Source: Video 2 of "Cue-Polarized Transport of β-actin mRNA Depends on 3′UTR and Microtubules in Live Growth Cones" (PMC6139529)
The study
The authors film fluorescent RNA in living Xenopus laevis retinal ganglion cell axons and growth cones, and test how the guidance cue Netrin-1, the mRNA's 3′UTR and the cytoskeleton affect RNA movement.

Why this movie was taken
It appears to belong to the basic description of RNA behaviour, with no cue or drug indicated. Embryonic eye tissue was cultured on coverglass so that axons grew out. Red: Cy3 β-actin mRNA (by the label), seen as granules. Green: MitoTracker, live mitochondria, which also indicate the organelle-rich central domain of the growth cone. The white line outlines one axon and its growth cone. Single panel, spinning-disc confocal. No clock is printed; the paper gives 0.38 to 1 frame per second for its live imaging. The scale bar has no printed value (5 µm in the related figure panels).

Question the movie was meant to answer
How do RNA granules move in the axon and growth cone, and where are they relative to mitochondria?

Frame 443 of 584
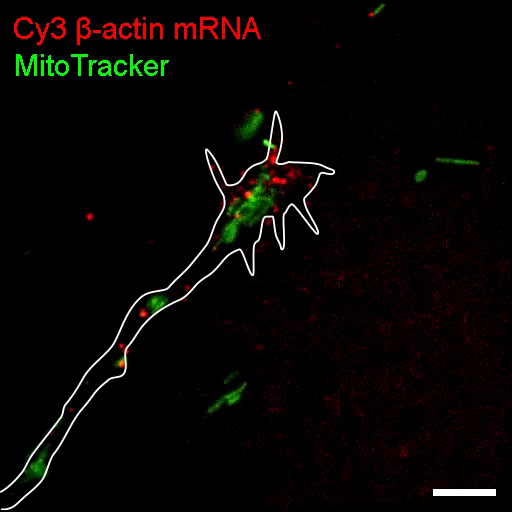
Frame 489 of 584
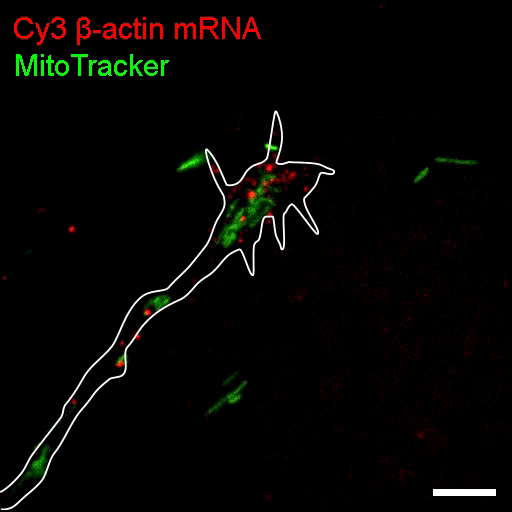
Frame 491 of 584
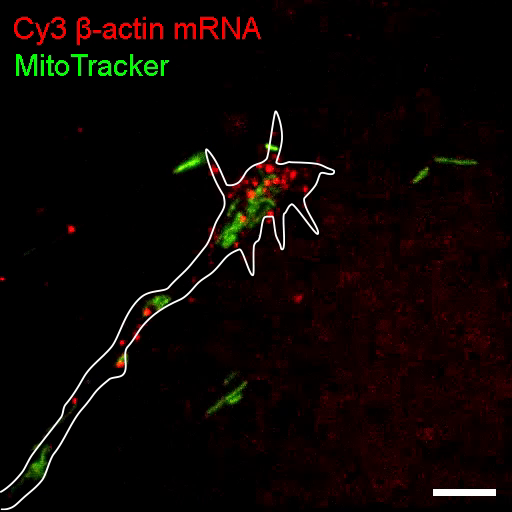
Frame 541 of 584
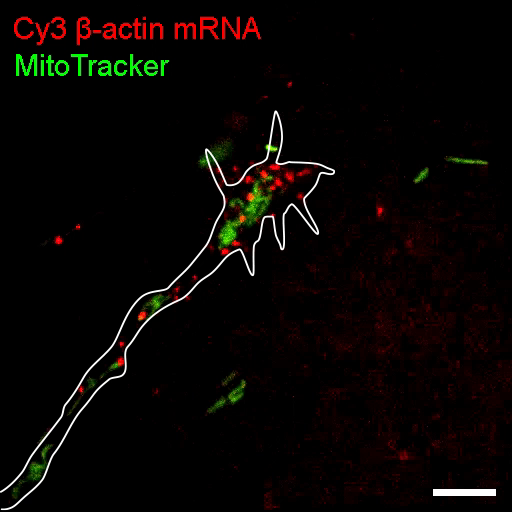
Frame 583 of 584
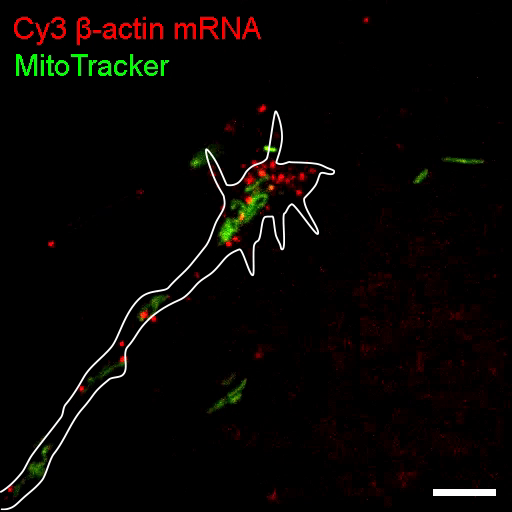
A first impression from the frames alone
A long-parked mitochondrion appears to leave its swelling while the RNA granules there stay behind. Seen: a mitochondrion sits in this swelling for about 530 frames, usually with one or more RNA granules on or beside it. In the frame 541-583 sheets, MitoTracker signal becomes an elongated streak in the shaft just rearward of the swelling. Two granules remain in the swelling, and another lies near the rearward end of the streak. The notes did not report this. Inference: it complements the many cases of granules leaving mitochondria, because here the organelle leaves and the RNA holds its place. That would mean the swelling itself, perhaps through its cytoskeleton, ER or another organelle, anchors RNA independently of the mitochondrion. Uncertainty: the streak could be a different mitochondrion arriving from behind while the parked one fades or defocuses.

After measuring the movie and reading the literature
RNA granule stays put while mitochondrion briefly retreats
In one event in one frog nerve fibre, a mitochondrion resting beside an RNA particle slid about 1.8 micrometres away and came back within about a minute, while the RNA particle moved only a fraction of that distance.

The claim was that a long-parked mitochondrion leaves a swelling in a frog retinal axon while RNA granules there stay, so the swelling must anchor RNA. What holds the granule cannot be tested here: no cytoskeleton, endosome or ER is labelled or disturbed.

The core event is real, once. The movie shows the cell of Figure 1D at about one frame per second. A kymograph and close-ups show the bright mitochondrion extend a thin process toward the cell body from about frame 515. Its body then slides 1.8 µm rearward by frames 554-562. The granule that had lain against it since about frame 395 keeps an unbroken track and moves only about 0.2 µm, in the opposite direction. Green signal on it falls from 70 to 7.5, the same as on a neighbouring granule with no mitochondrion (7.3), for about 24 seconds. Neighbouring granules rule out stage drift.

The description needs correcting. The departure is temporary: mitochondrial signal touches the granule again from about frame 572. A dimmer mitochondrion arrives from behind and joins the streak, so the first reader's alternative is half right. Whether the two fuse is unproven, because summed brightness is not conserved. Only one granule is in the swelling; the other sits in the neck.

The interpretation survives only in part. This granule did not need continued contact. Its steps were uncorrelated with the mitochondrion's during contact (r = -0.04), though this test had no positive control, and a weak correlation of 0.39 appeared over about 16 steps while apart. The granule also shifted by up to 0.45 µm around the loss and return of contact, so a faint link is not excluded. That the swelling is the anchor is not supported: equally still granules sit in the neck and shaft, and others cross or leave the swelling while the mitochondrion stays. Crowding alone might do.

No clear repeat appeared in two other two-channel movies, and a second case in this film is ambiguous.

The paper does not report the event in the text passages or figures examined. The nearest work, from the same laboratory, saw granules stop on mitochondria for minutes and move in synchrony with them. Others report RNA-bearing endosomes docking on mitochondria, β-actin mRNA docking at actin patches, and an mRNA that mostly does not travel with mitochondria. What is left is one example of docking that outlasts mitochondrial contact: an ordinary new case of a known kind.

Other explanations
1. A different mitochondrion arrived while the parked one faded: about 10% as the full account. The bright body is followed continuously out, but a second one did arrive, so half right.
2. Granule substituted by another: under 5%; continuous track.
3. Drift, splice or codec artefact: under 3%; neighbours fixed, frame differences smooth from 521 to 583, only frame 584 black.
4. Granule still tethered to a part of the mitochondrion below display threshold: about 12%. Green on it equals the mitochondrion-free neck granule (7.5 v 7.3), but both exceed empty background, display is clipped, and contact returned.
5. Passive crowding without any specific anchor: about 30%; compatible with the best explanation, not separable here.
6. Fusion of the two mitochondria: about 50%. They form one streak and peak brightness falls at about 567-571, but total signal drops too.

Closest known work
PMC5563073 (Wong 2017; passages opened) is nearest: Xenopus retinal axons in vivo, Cy5-UTP RNA with mito-GFP; granules stop on mitochondria, stay over 3 min and move in synchrony; 40.8% are stationary. Same system and contact; left as new is only one example of the reverse, where the mitochondrion moves and the granule does not.
PMC6333918 (Cioni 2019; passages opened): RNA-bearing Rab7a endosomes dock on mitochondria in these axons for over 2 min; suggests an unseen holder.
PMC9804286 (passages opened): β-actin mRNA docks at actin patches in hippocampal axons; docking without reference to mitochondria is known.
PMC9481926 (Cohen 2022; passages opened): Cox7c mRNA travels with mitochondria, Cryab mRNA mostly does not; uncoupled movement is known.
PMC6134038, PMC10477965: search results only, not opened.

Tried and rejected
Automatic mitochondrial distal edge: picked up the drawn outline and missed a visible gap; discarded. Intensity equalisation as proof of fusion: total not conserved. Step-by-step coupling: r = -0.04 in contact, 0.12 leaving, 0.39 apart (about 16 steps); no positive control. Second case, frames 390-460 (thin mitochondrion withdraws, granule near s 105-120 stays, green about 30 to about 10): granules cross there, identity uncertain. Video 10, frames 150-205: mitochondrial end retracts, granule does not clearly stay. Video 9: mitochondrion moves rearward at about 105-115, no parked granule on it.

